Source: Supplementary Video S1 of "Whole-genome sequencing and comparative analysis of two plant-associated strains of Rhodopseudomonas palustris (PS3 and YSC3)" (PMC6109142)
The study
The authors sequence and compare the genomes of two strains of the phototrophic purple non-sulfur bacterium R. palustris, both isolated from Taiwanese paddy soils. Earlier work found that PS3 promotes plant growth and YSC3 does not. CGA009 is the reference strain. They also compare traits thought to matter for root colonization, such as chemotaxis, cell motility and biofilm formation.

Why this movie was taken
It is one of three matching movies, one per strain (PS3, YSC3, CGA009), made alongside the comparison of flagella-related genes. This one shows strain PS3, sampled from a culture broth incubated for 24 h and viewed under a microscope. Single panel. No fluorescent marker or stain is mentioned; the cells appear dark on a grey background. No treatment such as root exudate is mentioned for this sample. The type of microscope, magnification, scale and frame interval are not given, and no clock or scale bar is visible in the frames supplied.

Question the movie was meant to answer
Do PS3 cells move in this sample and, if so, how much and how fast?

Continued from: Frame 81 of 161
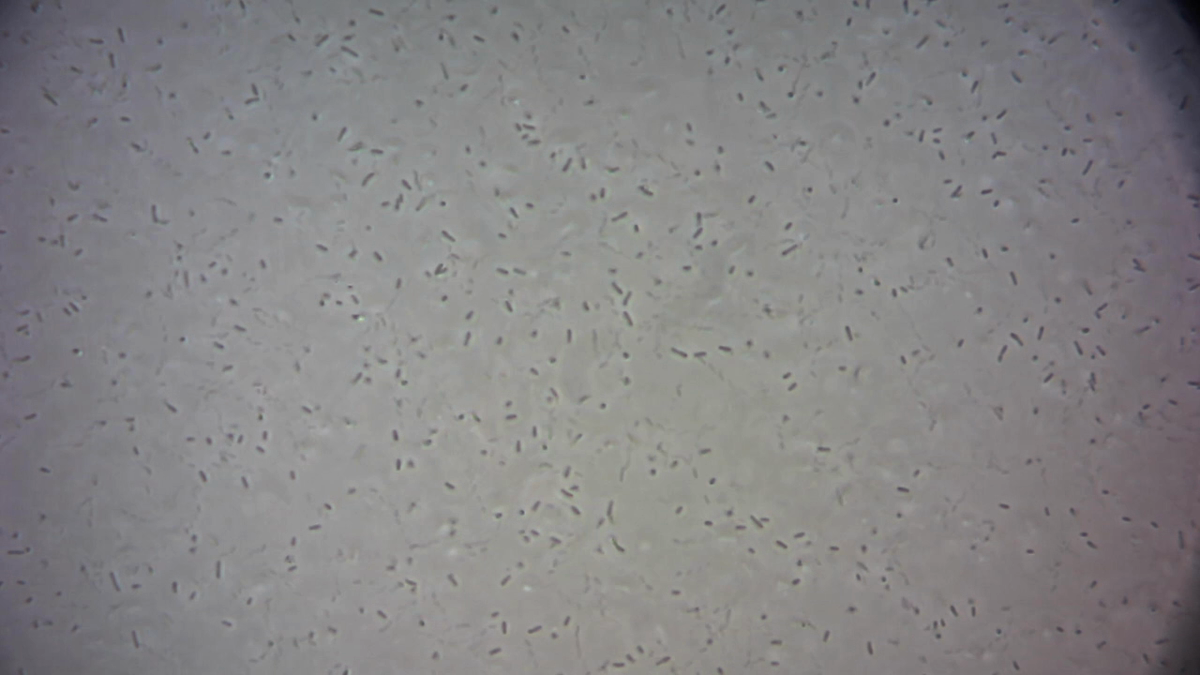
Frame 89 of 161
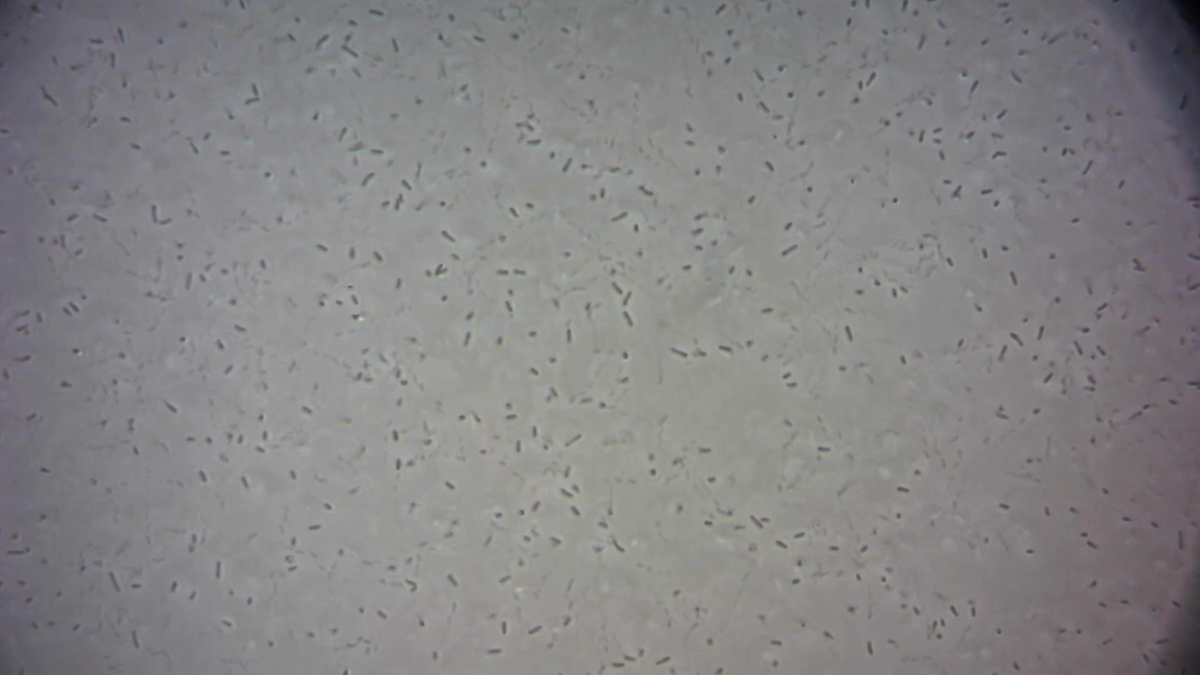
PS3's second, upper L at the left consists of two neighbouring cells with different freedom. The steep rod keeps its angle, while the rod at its foot tilts from crosswise to slightly upward, keeping its inner end beside the steep rod. Both are distinct in every image, so one rod turning between two positions is ruled out, yet the foot cell itself pivots. In the small cluster to the right, the short rod that rose to upright stays so through most of the interval, and the steep rod below the L also stands nearly upright.

Swimming continues among them. The arched streak above the small cluster breaks up as its swimmer moves on, and short faint traces pass below and beside it while its sharp rods stay at their spots. Below centre, a steep streak fades beside a curved cell that stays.

About 200 swimmers can still be followed per image, each covering about a body length per image, so neither the number of active cells nor their step has changed.

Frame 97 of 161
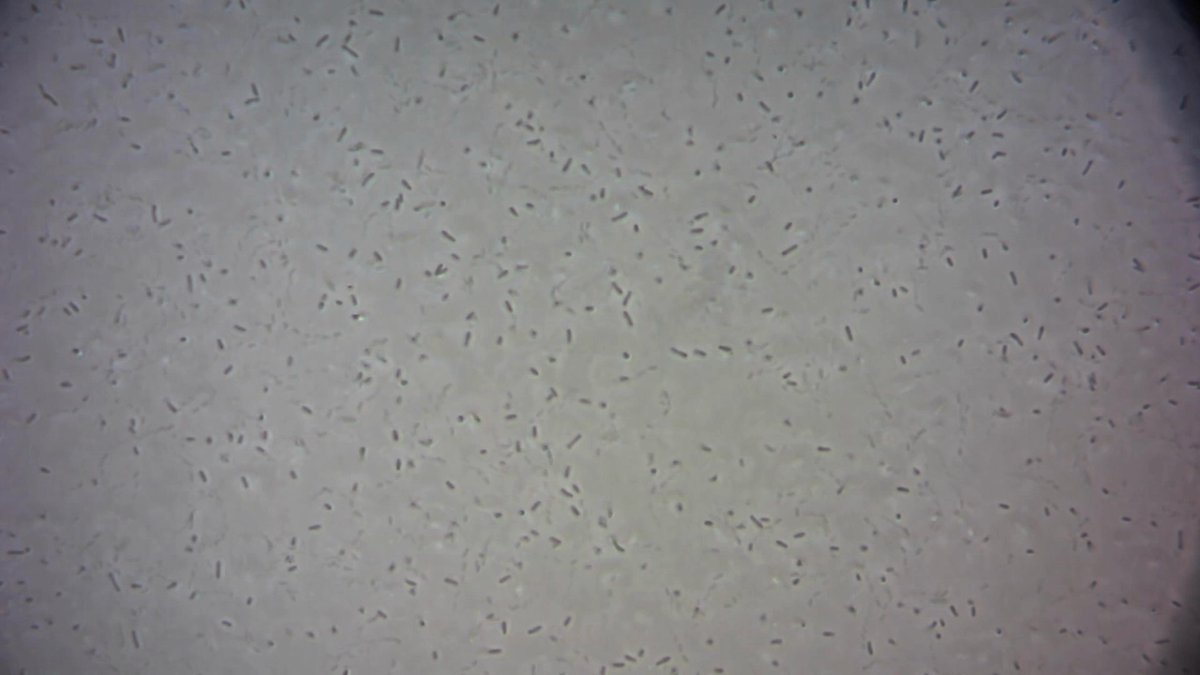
PS3's loosely held cells keep swinging while their neighbours stay firm. In the small cluster to the right of the upper L, the short rod that stood upright falls back to a slant without leaving its spot. In the central row of three, the middle rod lies tilted the opposite way from its earlier slant and eases toward flat, while the outer two hold their angle. At the upper L, the foot rod stays tilted slightly upward, and the parallel pair at the left does not move. Swings that go out and come back are what Brownian motion of a cell held at one end would give, though a motor that stops or reverses could do it too.

Small dark marks below the L include held cells and others that pass, and no approach to a lasting rest can be followed there.

The thin trails above and below the L fade as their swimmers go on, and the joint change in the last step is only the next image arriving. New trails at many angles among unmoved rods show continued flagellar swimming.

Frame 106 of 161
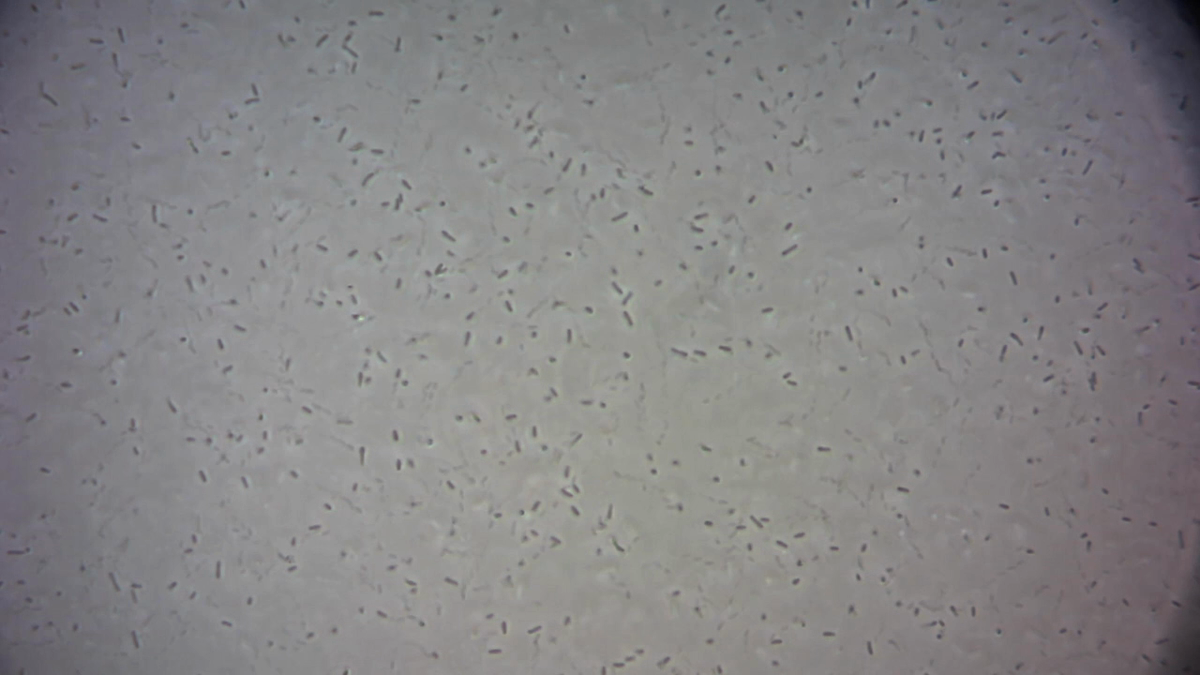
PS3 swimmers cross the held layer on independent courses, and the long winding trail toward the right is the work of more than one. Beside a steep rod there, one cell comes down toward the middle of the trail while another swims up and across to meet the same place, and still others pass nearby on their own headings. Their retained paths join end to end, so the bends do not record one cell changing direction. Neighbours moving in opposite directions beside rods that stay put rule out flow.

At the left, the foot rod of the upper L swings from tilted slightly upward, through crosswise, to slanting downward, with its inner end always near the foot of the steep rod. One cell pivoting about a held end explains this, since each intermediate angle is seen. Below it, the separate steep rod begins to lean.

The outer rods of the central row keep place and angle. Each swimmer still advances about a body length per new image, and about a third of the followable cells are swimming.

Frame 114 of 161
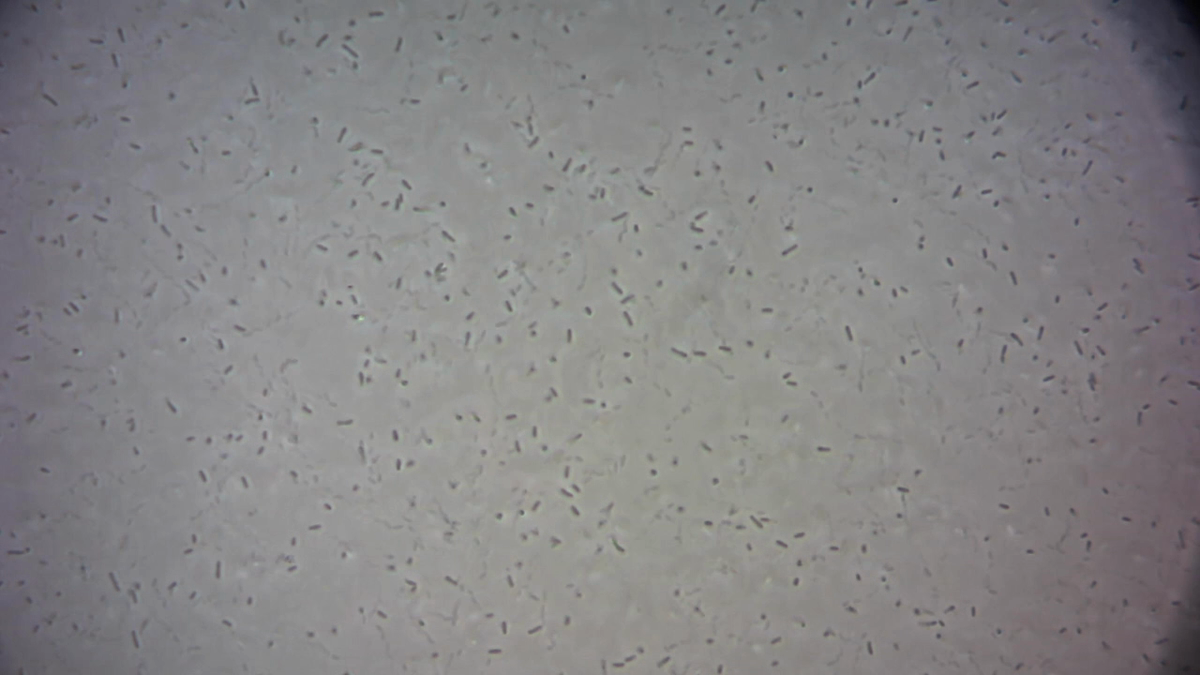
No new PS3 cell needs to settle to explain the slanted rod at the foot of the steep rod, above and to the right of the left-hand parallel pair: it is the foot cell of the upper L, swinging further. It slants downward from the start and steepens image by image, keeping its upper end near the foot of the steep rod, which stays upright. Below it, the other long rod leans over in the same gradual way. Pivoting about a held end explains both. The swing takes only a few images, far too fast for growth or budding.

Around them, swimmers continue to pass. A long slanting trail right of that rod and a beaded one lower down become clear, while short streaks below them are replaced. The winding trail toward the right has largely broken up, as expected once the cells that drew it have moved on. The outer rods of the central row have not moved, so this is swimming past attached cells, at about the same step per image as before.

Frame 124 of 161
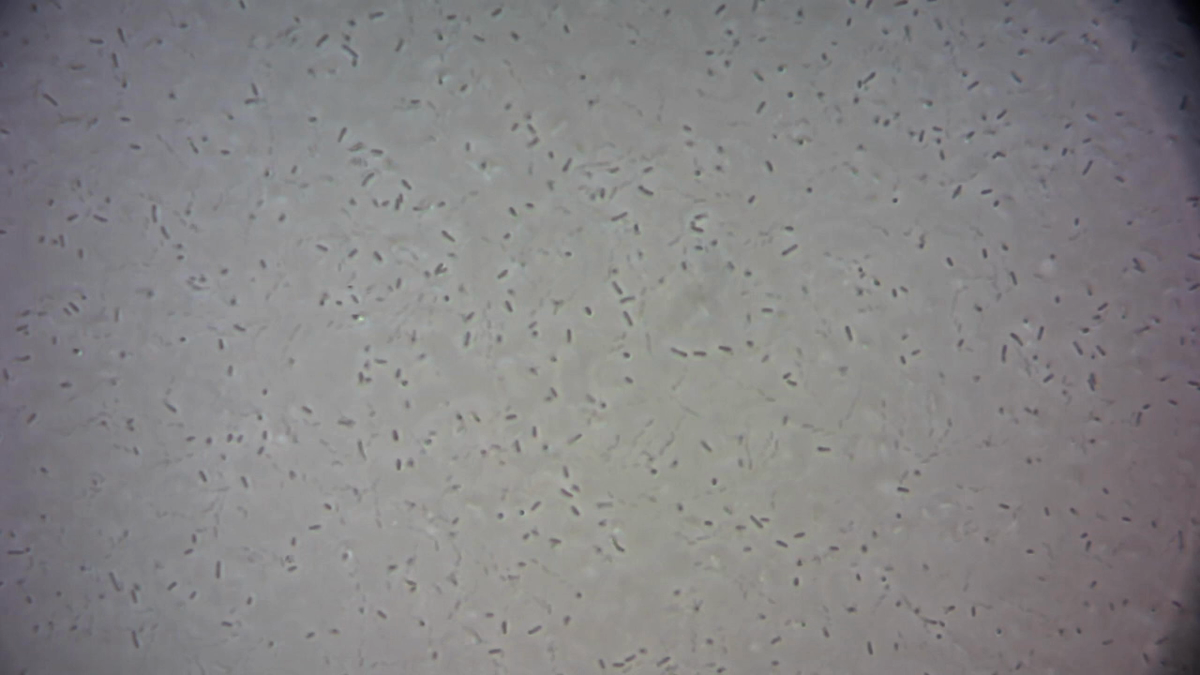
A long PS3 rod to the right of the left-hand parallel pair turns in place through this interval. It starts slanted, flattens step by step, and lies crosswise at the end, with small neighbours beside it and swimmers passing over it. The sets of short slanted marks seen around it are this rod, its retained earlier angles and those neighbours, rather than a group of cells arriving and leaving. Above it, the slanted rod at the foot of the steep one swings closer to upright. Both cells are probably held at one end; nothing here shows whether a motor or Brownian motion turns them.

The parallel pair and the faint steep rod beside it stay, as do the outer two rods of the central row, so many cells are held firmly.

New winding and beaded trails lie below them. The faint traces change together in the last step because a new image arrives, moving all swimmers on at once. About 200 can be followed per image, half as many as the held cells, unchanged.

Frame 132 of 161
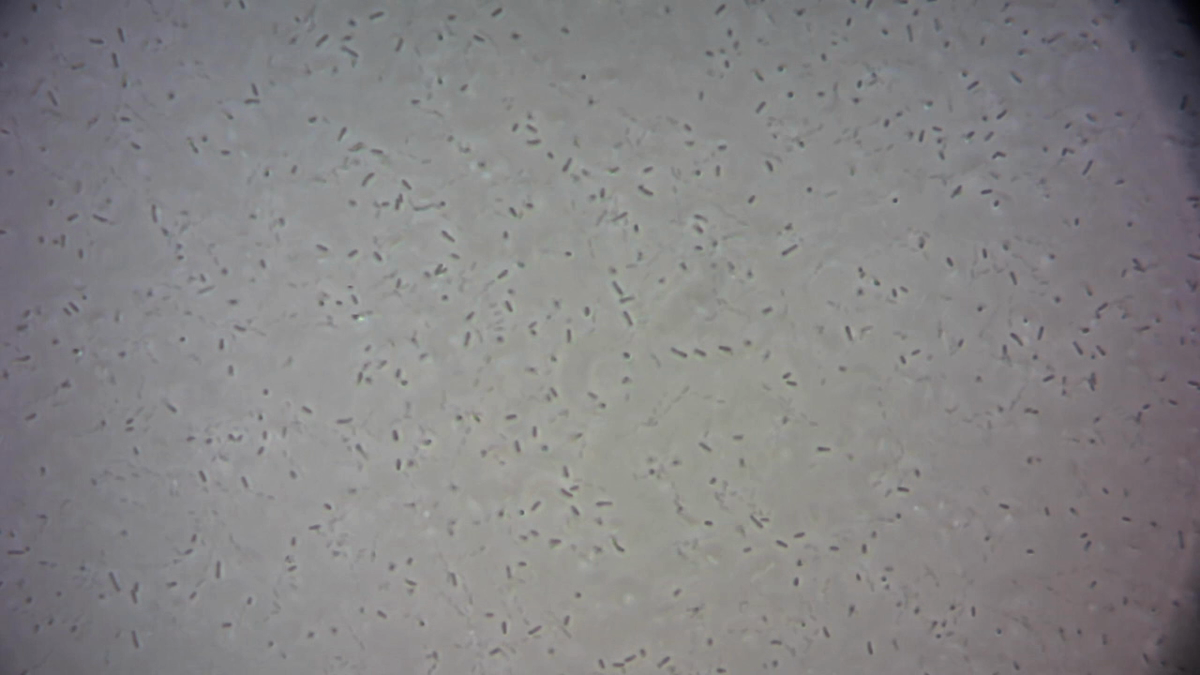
The long PS3 rod to the right of the left-hand parallel pair keeps turning. Crosswise at the start, it tilts up the other way over the next images and holds that slant, staying at its spot throughout. A single cell is followed from image to image, so exchange between cells is not needed: it is loosely held and free to rotate. The parallel pair and the outer rods of the central row keep place and angle, as more firmly held cells should.

Swimmers keep passing. Nearly horizontal traces run beside and above the row of small cells below the parallel pair, yet that row barely shifts. Activity on the scale of single cells, beside unmoved neighbours, fits self-driven swimming better than fluid carrying the whole group. Small marks that become distinct to the left of the row may be cells settling or coming into focus.

The new beaded trail below centre adds another fairly steady run. The followable cells are still about one-third swimming and two-thirds held.

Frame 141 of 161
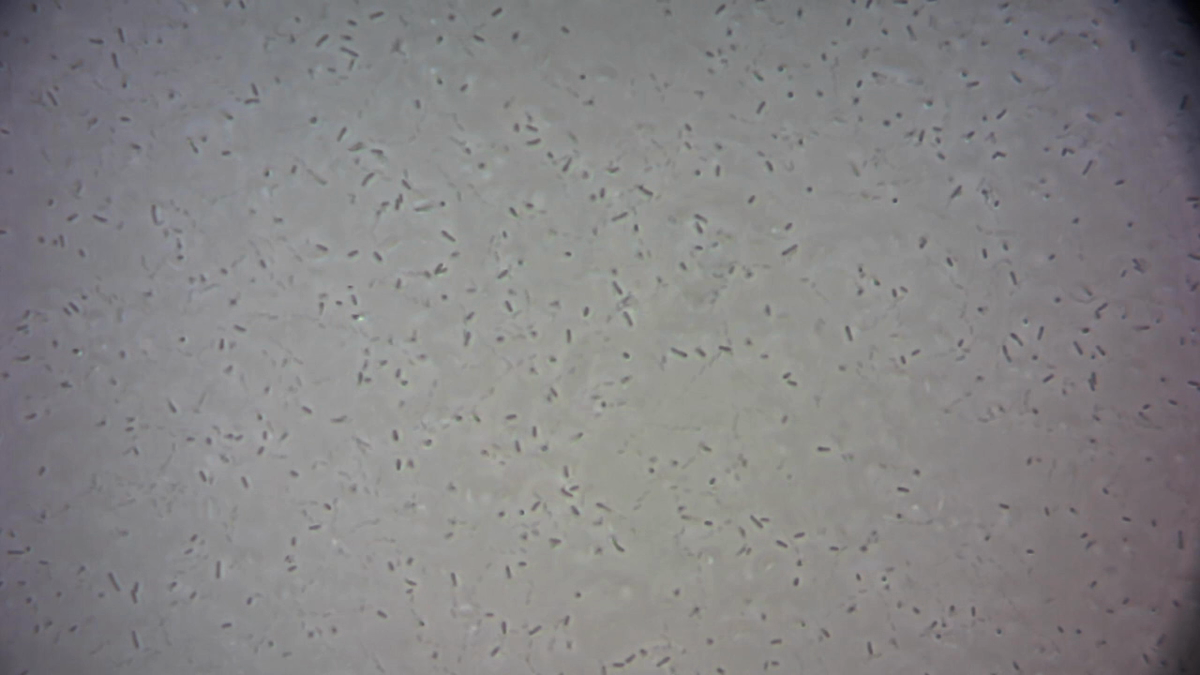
A held PS3 cell gives up its place here. The long rod that has been turning to the right of the left-hand parallel pair holds its slant for the first half, is then overlapped by a small cell, and is gone from its spot in the last images, leaving only short neighbours. It probably detached, or was dislodged by the newcomer; tipping on end is also possible. Its going takes about one or two image updates, so the fading of the two slanted marks below the short column of small cells is a real change rather than the clearing of an old picture.

Around the pair, single swimmers can be followed on independent courses at the same time: one rises steadily past it, another descends nearby, and a third crosses toward the right. Opposed headings side by side exclude flow, and the bent trail seen in this area may combine such paths.

The parallel pair and the outer rods of the central row do not move, while the beaded trail below centre has gone as its swimmer moved on.

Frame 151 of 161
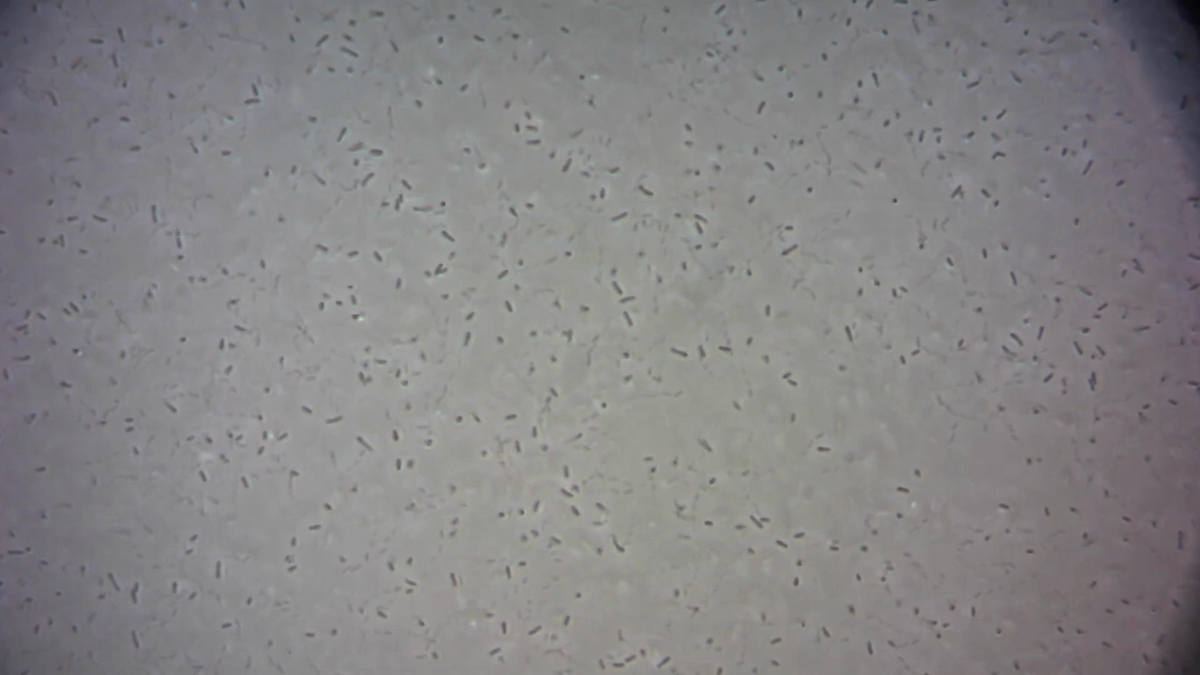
PS3's central row of three is not uniformly fixed: its middle rod turns from slanted to almost upright during this interval, while the rods on either side keep their place and angle. The same rod was nearly flat earlier and slanted the other way at the start, so it is probably held at one end and free to swing, whereas its neighbours are bound more firmly.

Swimmers pass below and beside the left-hand parallel pair, where small cells appear and move on from image to image. The marks that seem to hold steady and then vanish together do so because each image lasts two or three frames and retains part of earlier ones, so neither their steadiness nor their loss shows attachment or departure.

A thin horizontal trail forms late below and left of the row of three, and new winding ones lie farther right. Their varied directions beside unmoved cells fit continued flagellar swimming. About 200 swimmers and 400 held cells can be followed per image, the same balance as before, at about one body length per image.

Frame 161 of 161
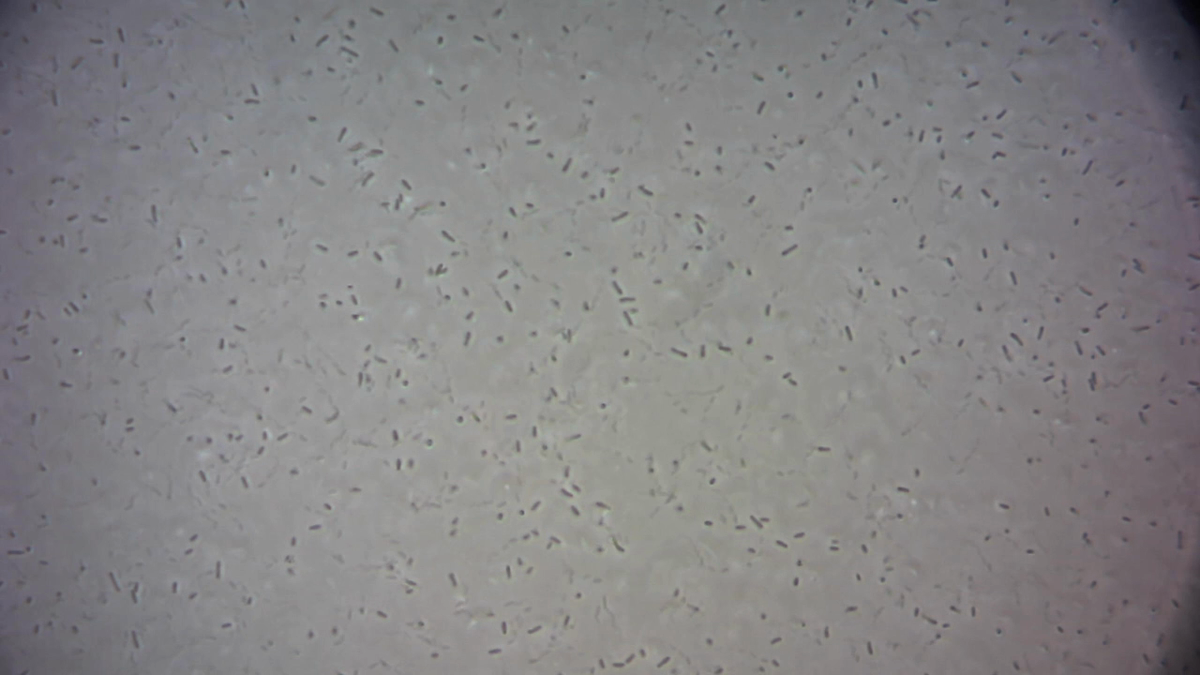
PS3 ends the movie as it began, with about two-thirds of the followable cells held in place and one-third swimming among them. Right of the left-hand parallel pair, a small cell and a steep rod come to adjoin late in the interval and stay to the end, another candidate for settling, while slanting trails of swimmers pass around them. In the central row of three, the middle rod stays upright between two neighbours that keep their angle. The pair, the steep rod above it and the outer rods of the row do not shift, so flow cannot explain the moving cells; flagella driving cells on differing headings can.

Over the whole movie, swimmers advance steadily, about one body length per new image, with no trend in their number or step. The held cells differ in firmness: some never turn, many rock or swing about one spot, and a few arrive or leave. PS3 therefore swims in this 24 h sample, with a measurable swimming share, but speed in real units still needs a scale and a frame interval.

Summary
*R. palustris* PS3 appears as two coexisting populations: cells held at one spot, probably on the glass, and cells swimming between them. In this species flagella are polar (PMC6286529). Each new image, every two or three frames, retains part of earlier ones, so a swimmer draws a dark head followed by fading beads. Allowing for this, about 200 swimmers and 400 held cells can be followed in a single image, while roughly a third of all cells cannot be followed long enough to class. Swimmers advance about one body length per image on independent headings beside rods that do not drift, which excludes bulk flow.

The held cells are not rigid. Some, such as the left-hand parallel pair and the outer rods of the central row, keep their angle from frame 1 to 161, but many rock or pivot. The middle rod of that row swings from slanted through flat to upright; a rod left of centre turns one way through about a full circle (frames 28–62); a foot rod at the left swings step by step (frames 72–124). Some cells come to rest (frames 36–40, 64–72) and some leave (frames 58–64, 137–140). The overall balance does not change.

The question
Yes, PS3 cells move. Of the cells that can be classed, about one-third swim and two-thirds are held, and many of the held ones rock in place. Typical swimmers cover about 1.2 body lengths per new image, on nearly straight or gently curved paths, steadily across the movie. The jump after frame 58 is a gap in the recording, not faster swimming. Speed in micrometres per second cannot be given without scale and frame interval.

The matching movies help. In the YSC3 movie about one-fifth of the classed cells swim, with a similar step per image. In the CGA009 movie no swimmer was found in the steady opening part (frames 1–47) and its cells hardly rock; later its whole field slides. This suggests that PS3 has a larger swimming share than YSC3, rather than faster swimmers, if the recordings match. One field per strain cannot separate strain from differences in slide or culture.

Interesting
First, swimming beside lasting attachment suggests that PS3 divides into motile and surface-held cells at 24 h, which could help root colonization. PS3 is reported to form more biofilm than YSC3 (PMC7889516). I am confident that both states exist, but not that they are regulated. Replicate slides, flagellar staining and coated glass would test this.

Second, many held cells are probably fixed by one pole, as they keep their place while turning. Alphaproteobacteria commonly carry an adhesin at one pole (PMC9648850). For most, back-and-forth swings fit Brownian motion; a few that turn steadily one way are probably driven by their motor. Fast imaging of adhesin and motor mutants would separate these.

Third, about four in five well-followed swimmers curve in the same sense, clockwise as displayed. *E. coli* is known to circle clockwise close to a solid surface because body and flagella counter-rotate (PMC4438609), so many PS3 swimmers are probably running near the glass. Confidence is moderate, since the optical orientation is unknown; tracking at several depths would test it. Sharp reversals were almost absent, though tracking may miss them.

